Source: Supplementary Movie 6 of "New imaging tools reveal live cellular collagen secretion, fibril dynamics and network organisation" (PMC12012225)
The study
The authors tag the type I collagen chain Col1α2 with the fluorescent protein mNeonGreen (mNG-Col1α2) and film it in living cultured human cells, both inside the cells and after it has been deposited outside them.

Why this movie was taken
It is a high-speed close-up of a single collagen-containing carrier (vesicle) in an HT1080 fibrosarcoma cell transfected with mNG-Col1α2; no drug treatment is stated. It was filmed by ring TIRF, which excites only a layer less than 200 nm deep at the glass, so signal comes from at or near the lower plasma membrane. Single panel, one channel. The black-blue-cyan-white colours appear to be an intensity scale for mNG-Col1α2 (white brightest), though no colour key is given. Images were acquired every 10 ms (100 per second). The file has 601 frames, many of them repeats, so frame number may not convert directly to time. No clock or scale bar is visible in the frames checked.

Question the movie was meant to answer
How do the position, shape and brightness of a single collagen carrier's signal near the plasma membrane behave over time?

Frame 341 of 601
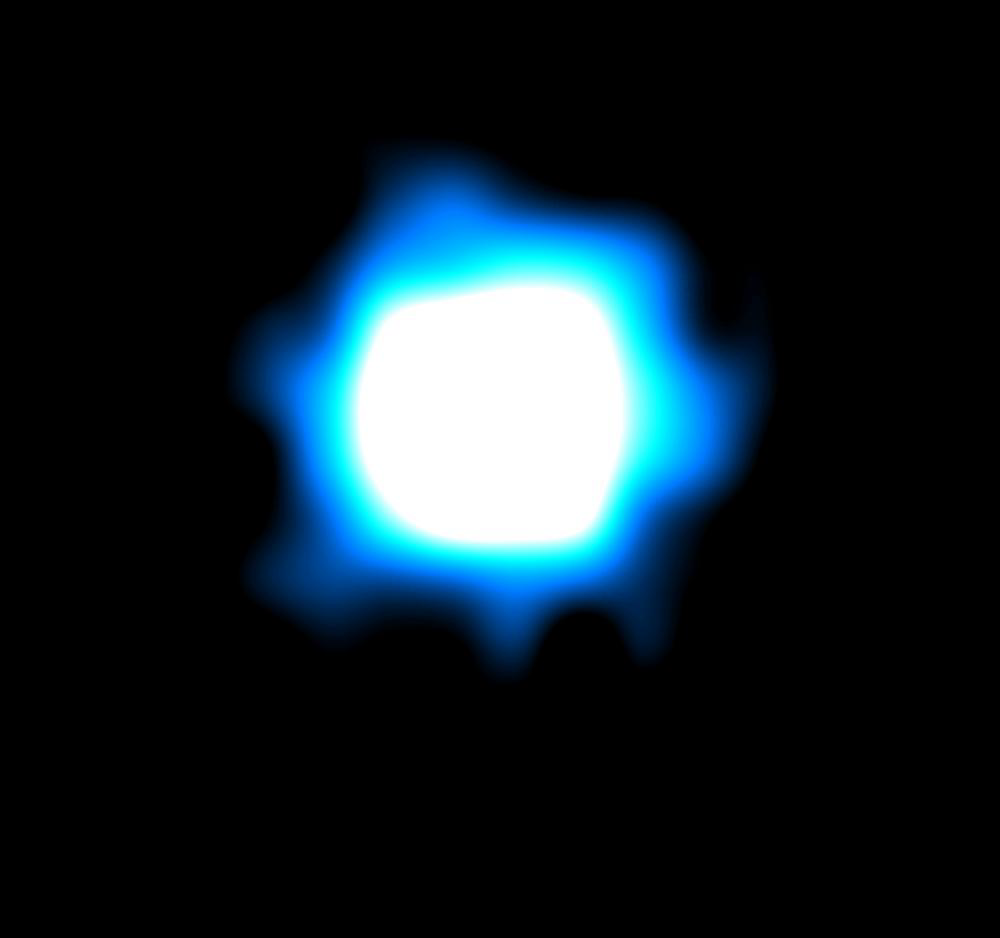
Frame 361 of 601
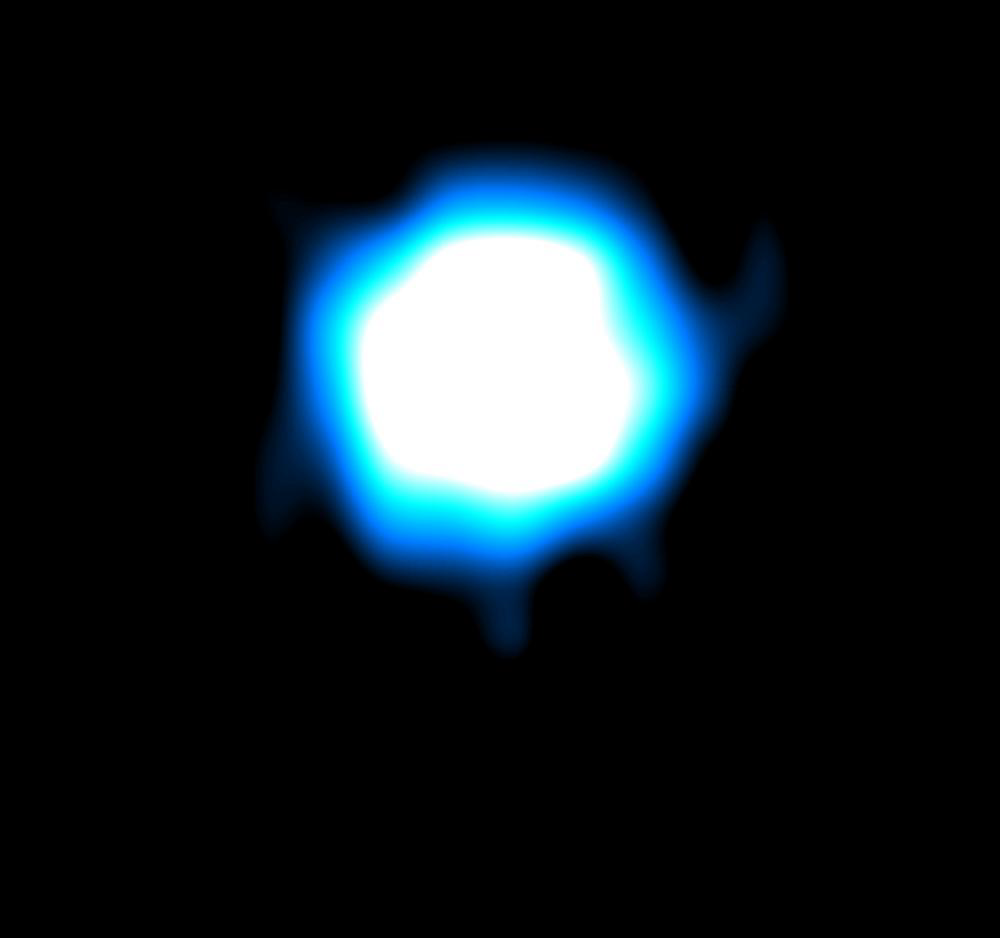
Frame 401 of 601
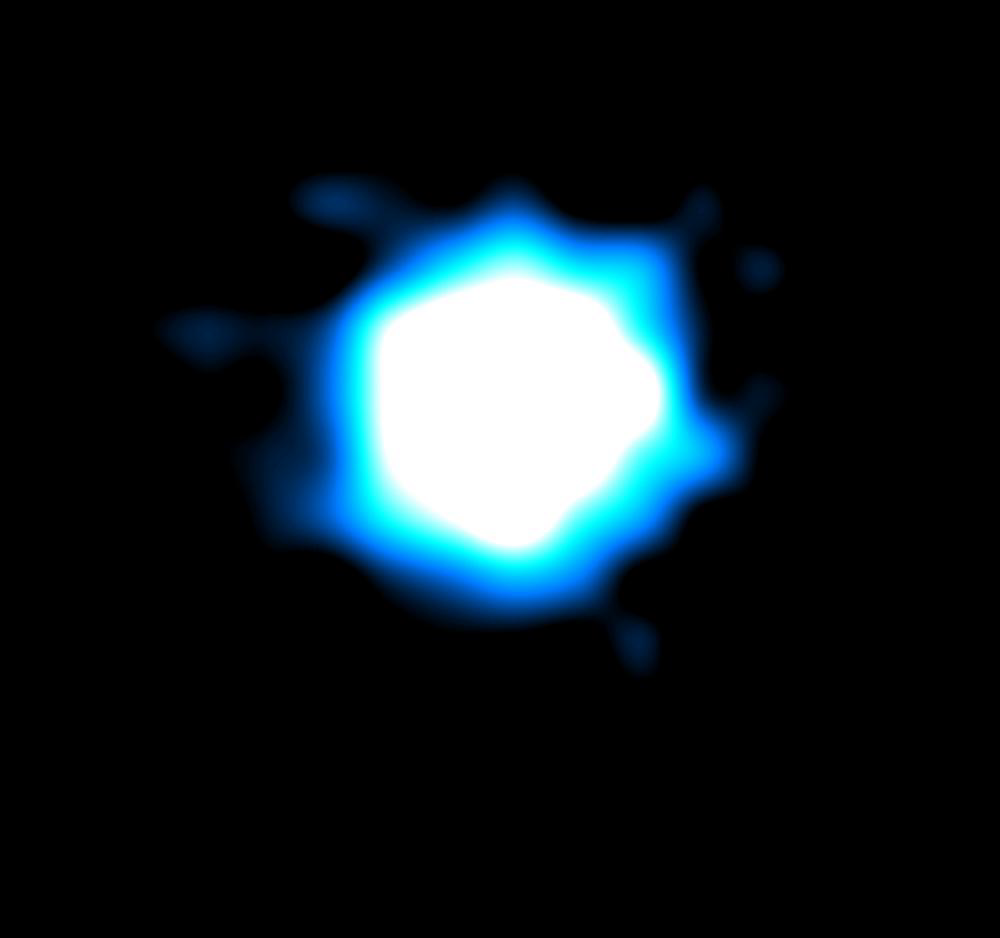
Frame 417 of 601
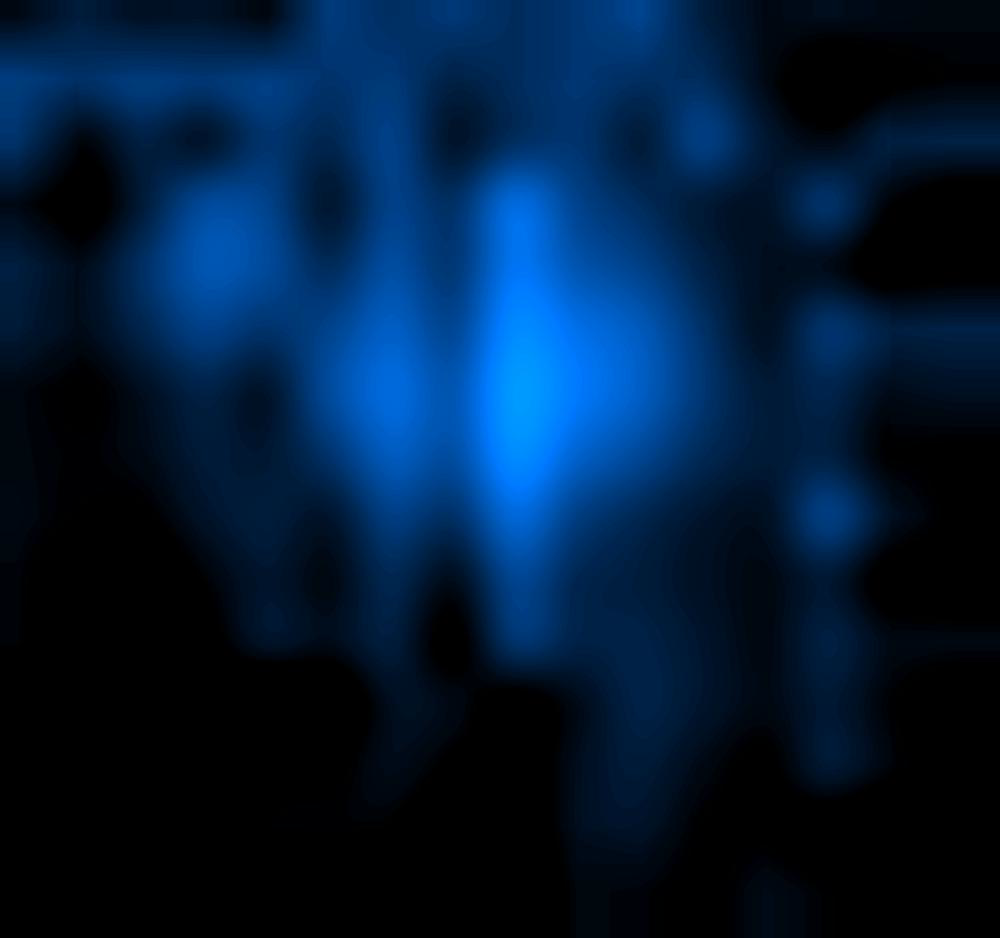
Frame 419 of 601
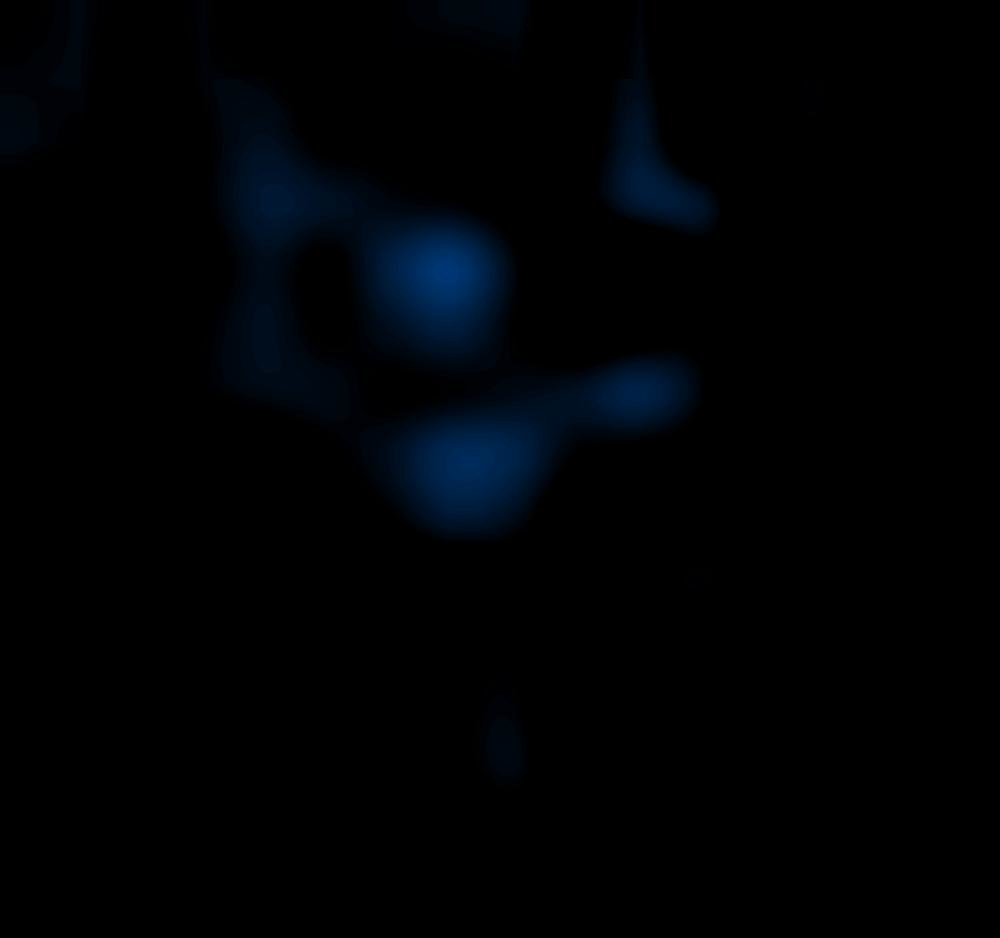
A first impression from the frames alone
Compact cargo becomes a wider, uneven haze before disappearing. Seen: at 408 the mNG-Col1α2 core is compact and saturated. At 417 it is replaced by a dim streak at the former centre plus weak signal well beyond the old rim, reaching farther toward the arrival side than the opposite side. At 419 only dim patches remain. Established: fusion can spread soluble cargo sideways, whereas withdrawal in TIRF should mainly dim a spot in place. Inference: this is the best candidate for fusion and rapid procollagen escape, perhaps along an uneven gap under the cell. No clear flash or expanding ring precedes it, and saturation could hide a flash. Parallel stripes leave a faulty exposure or processing as a serious rival.

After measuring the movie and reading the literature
Collagen carrier bursts into a brief haze
In one filmed carrier, a parked collagen spot at the cell's lower surface abruptly becomes a wide, dim, lopsided haze for one distinct picture and is then gone, which fits the emptying of a vesicle that the paper itself reports for this movie but does not by itself prove it.

What cannot be tested here comes first. The movie has one carrier, one colour, a clipped display and a field of about 16 by 15 camera pixels. There is no membrane or pH marker, so membrane fusion is inferred, not seen.

Cells export collagen in membrane carriers that must fuse with the surface membrane. This carrier enters from the top, overshoots downward, returns and parks. It stays compact for about 170 distinct frames with no loss of core area. Between 415 and 417 the spot becomes a wide dim haze; 419 holds faint patches and 421 nothing. Signal far outside the old rim is 0.3 on average, never above 2.3 in 166 docked frames, and 46 at 417. The observation is therefore confirmed in 1 of 1 carrier.

The cause is less certain. A spot that only dims fits 417 poorly (R2 0.58), and a broad cloud fits best (0.75). But a fast-moving spot on a bent path reaches 0.72 and a widened, defocused spot 0.67. No brightening precedes the change, and the total signal cannot be followed: the 417/415 ratio runs from 0.57 to 0.98 with the assumed colour scale. Against motion, the carrier stayed compact during its fastest earlier step. I put fusion with sideways escape at 70%, helped by the paper's own second example.

Two details of the first reading change. The stripes are enlarged camera pixels, not a failed exposure: specks throughout the movie lie on a lattice of about 62 px. The haze is lopsided beyond pixel shuffling (0 of 20,000) and points up, 68-129 degrees, which is toward first entry but away from the final approach. A preferred escape route under the cell is possible but untested.

The paper already says that this carrier stops, fuses and releases its contents, cites this movie for release and dispersal, and plots a burst with a one-sided cloud. Its supplementary images show no secretion events. The nearest independent study reports collagen X exocytosis near focal adhesions, with diffusion of the released protein. Only the measured lopsidedness of one cloud is left, so the finding is ordinary.

A caution: at 10 ms per distinct frame the pause is 1.7 s, against a mean of 33.4 s, and the entry step about thirty times the reported HT1080 speed. The disappearance is also faster than the burst of more than 1 s in Fig. 3B. The time base may be wrong or sub-sampled, so no speed or diffusion value should be taken from this file.

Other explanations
1. Fast sideways exit blurred within one exposure: about 12%. For: R2 0.72 with a two-segment path; haze reaches the top edge. Against: straight-line blur fits worse (0.65); an earlier 5-pixel step left the spot compact.
2. Withdrawal from the TIRF layer, with or without defocus: about 12%. For: a centred widened spot gives R2 0.67, no flash is seen, and the signal ends in zero. Against: constant-width dimming fits worst (0.58), and the haze is off-centre.
3. Faulty exposure, stage or focus slip, or codec error: about 6%. For: a single odd picture and no neighbour in the field. Against: stripes are enlarged camera pixels; residue at 419; the signal never returns.
4. Photobleaching: under 1%. Core area is alike in the first and last thirds of docking (64,917 versus 64,535 px), then gone in two distinct frames; saturation limits this check.

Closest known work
Nearest: PMC12012225 (source, opened): same movie, same reading.
Nearest independent: PMC6605799 (opened, passages): TIRF of collagen X exocytosis at hotspots near focal adhesions in HeLa cells; says released soluble ColX diffuses out. Different collagen, hotspot location rather than the shape of a single burst.
PMC3214045 (opened, passages): dispersal of VWF and its propolypeptide from single fusion sites; other cell and cargo.
PMC8860094 (opened): procollagen I live imaging; no match for TIRF, exocyt or burst.
PMC5525284 (abstract only): model of lateral diffusion after fusion for membrane cargo.
Left as new: only the measured lopsidedness of one cloud, not its cause.

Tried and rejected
A grid-resampling test for native pixel size gave no clear minimum; the speck-comb test did. Stripes as an instrument fault: dropped on that basis. 'Toward arrival side': failed for the final approach. My earlier statement that about 40% or 69% of the signal remains in the field is withdrawn as dependent on the colour scale. My earlier guess that the direction was partly chance is weakened by the shuffle test.
Time base: at 10 ms per distinct frame the pause (75 to 415, about 170 frames) lasts 1.7 s, against a mean of 33.4 s, n=14 and whiskers from near 7 s; the 65-67 step would be about 25 um/s at 48 nm/pixel against 0.84 um/s in HT1080, n=46. The file may be sub-sampled, so no diffusion coefficient was derived.

